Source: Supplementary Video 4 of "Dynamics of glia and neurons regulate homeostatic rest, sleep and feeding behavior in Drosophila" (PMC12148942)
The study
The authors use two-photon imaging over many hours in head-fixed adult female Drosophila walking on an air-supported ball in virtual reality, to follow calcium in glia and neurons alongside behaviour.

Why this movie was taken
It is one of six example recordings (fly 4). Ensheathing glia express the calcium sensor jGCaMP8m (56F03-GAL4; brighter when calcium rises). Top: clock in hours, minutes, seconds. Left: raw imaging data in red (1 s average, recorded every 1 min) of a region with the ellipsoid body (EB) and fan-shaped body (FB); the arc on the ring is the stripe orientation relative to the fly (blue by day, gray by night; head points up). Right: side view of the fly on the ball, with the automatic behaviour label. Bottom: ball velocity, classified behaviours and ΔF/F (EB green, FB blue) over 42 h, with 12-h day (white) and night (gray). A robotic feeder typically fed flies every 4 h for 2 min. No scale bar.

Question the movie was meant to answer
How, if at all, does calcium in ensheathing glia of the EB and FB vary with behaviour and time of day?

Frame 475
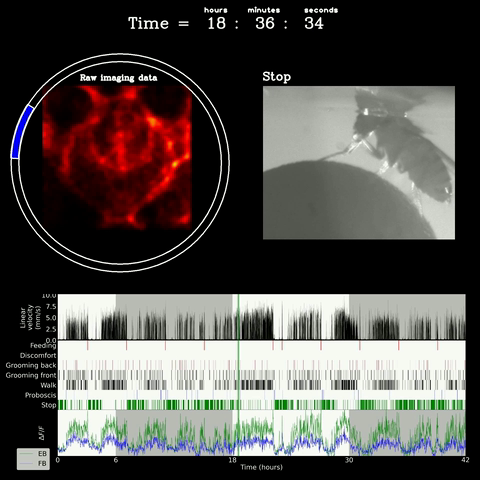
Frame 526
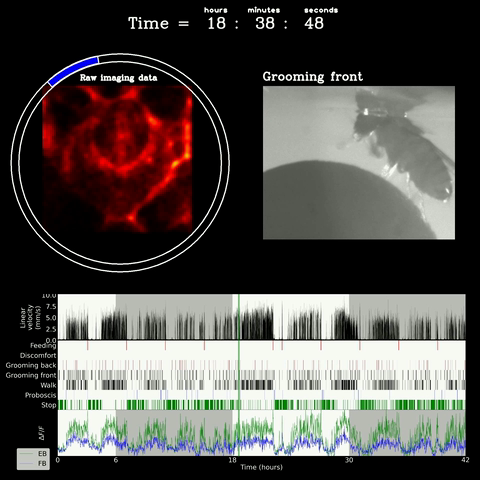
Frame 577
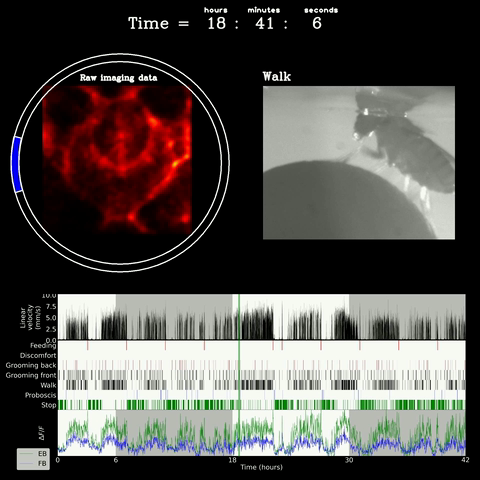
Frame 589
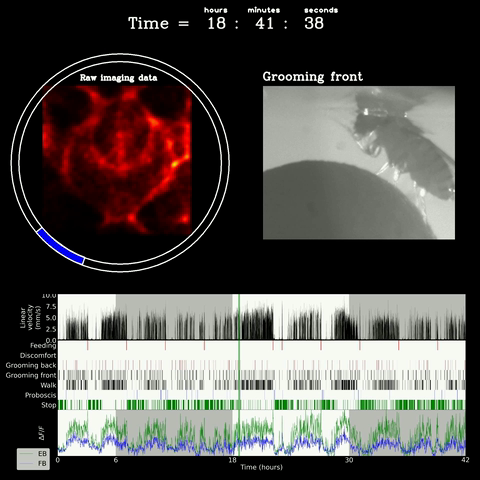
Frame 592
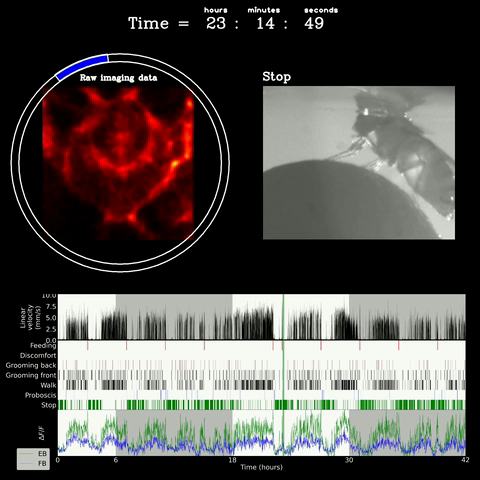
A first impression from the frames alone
A skipped meal near hour 19 acts as an accidental starvation test: the longest high-calcium state lasts until food returns near hour 22. No meal is marked between about hours 15 and 22, although the 4-h schedule predicts one near 19. The most intense walking and the longest EB/FB plateau fall in this gap, and both collapse around the off-schedule meal near hour 22. A scheduled meal follows near 23, and the abdomen is then pale and swollen. Hunger may prolong the awake state and delay glial recovery, so that meal timing decides how long calcium stays high. Morning light and clock-driven activity overlap with this period and could also contribute.

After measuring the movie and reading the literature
A missed meal keeps fly and glia active
When one of this fly's four-hourly meals was left out, it kept walking and its brain glia stayed high in calcium until food came, but the paper already plots what appears to be this same seven-hour gap as a food-deprivation trial.

What would prove the reading, omitting single meals at random hours, cannot be run from these movies. Hunger as the cause is therefore inferred; the missing meal and the long active state are seen.

This fly's feeding marks fall every four hours to 15.06 h, then none until 22.14 h. In that 7.08 h gap glial calcium in the ellipsoid and fan-shaped bodies stayed high for 4.0 h, longer than in any of 55 regular four-hour intervals across six flies. Part of that is arithmetic, since a meal usually cuts a plateau short. Walking was ordinary until the fourth hour and exceeded regular intervals only afterwards; calcium was no higher than usual. After food, walking nearly stopped and calcium halved in about ten minutes. The movie has no footage there, so this is read from the plot. In the paper's less processed trace the fall is real but incomplete. The pale, larger abdomen follows two meals within an hour.

One of five other movies has a long gap. Fly 2, unfed for 16 h, walked ever more until food, then stopped; its longest calcium run beats its regular ones at only 7 of 10 settings. Four of 4 flies fed about an hour after lights-on lost their morning plateau soon after, though flies 3 and 6 regained high calcium within two hours; the two unfed flies kept theirs. Light plausibly started fly 4's plateau, since it began at 18.2 h, before the missed meal was due; lack of food plausibly extended it.

Two stronger claims fail. Meals do not alone decide the end: 12 of 50 plateaus ended without one, 3 of 8 in this fly. Nor is glial recovery slowed: the fall is as fast as after other meals. What is late is rest, and the authors showed that calcium stays high when flies are kept active after feeding.

The finding is in the paper. Supplementary Fig. 20b has a 7.1 h 'Food deprivation' panel matching this gap and a 16.0 h panel matching fly 2, by shape and length rather than by stated identity. Supplementary Fig. 3a shows the whole recording, captioned only as fed every 4 h. Fig. 4d-f reports four such trials: starvation-driven walking, slow calcium rise, saturation, then rest. Whether the gap began as an accident is untested. Starvation wakefulness and sleep after meals were known.

One weak lead remains: in fly 2, but not fly 4, calcium sags while walking increases, with drift a live rival. The finding is real, ordinary and already explained.

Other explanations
1. Morning light and clock drive alone, about 15%. For: the plateau starts at about 18.2 h, just after lights-on at 18 h and before the missed meal was due; fed flies 3 and 6 also have high morning bouts. Against: the 4 fed flies drop after the meal 1.1 h into the morning, but no fly was imaged both fed and unfed at the same hour, and these drops do not exclude light prolonging an unfed plateau. Light probably set the onset. 
2. Interval arithmetic: a plateau normally cut off at 4 h simply runs on. This is not excluded and is compatible with the favoured reading; it removes any need for hunger to raise or delay anything in the glia itself. 
3. Drift, bleaching or plot processing, about 3% as the cause of the plateau. EB, FB, walking and stop rows change together at a feeding tick. It does affect levels: Supplementary Fig. 3a shows a baseline rise that the movie trace lacks. 
4. Food or feeder directly lowering calcium, about 2%. Against: Fig. 3e,f; the 23.07 h meal comes with a brief EB spike. 
5. Abdomen as proof of prior hunger: not separable from two meals in 0.9 h or from leg posture.

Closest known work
Nearest: PMC12148942 (source, opened): apparently the same recording and the same result, shown as food deprivation. Nothing is left as new apart from the detail that this fly's plateau began at lights-on before the missed meal was due, and the weak fly 2 lead under novel case. 
PMC5119887, Postprandial sleep mechanics in Drosophila (opened): sleep rises after meals and with volume; no glial imaging in the passages read. 
PMC2954043, sleep-feeding conflict (opened): starvation suppresses sleep by impairing its initiation; no glial imaging in the passages read. 
PMC5042652, starvation-induced hyperactivity (opened): sustained locomotion through AKHR octopaminergic neurons; no glial calcium in the passages read. 
PMC7426065 (not opened, abstract): starvation-induced sleep loss is said not to cause rebound.

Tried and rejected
A new plateau starting when the 19 h meal was missed: rejected, it began at about 18.2 h. Slower glial recovery after the gap: not seen. Meals as the only terminator: rejected, 12 of 50 runs in six flies end earlier. More walking than usual before the 4 h mark of the gap: not seen (0.34 v median 0.35). Higher calcium than in regular intervals: not seen. Uniform repeat of the longest-run measure in fly 2: not obtained. Full return to baseline after food: not supported by Supplementary Fig. 3a. EB extraction is partly hidden behind FB in flies 1, 3, 5 and 6, so FB was measured too. Abdomen was not segmented. Flies are too few for a test of hunger against hour of day.

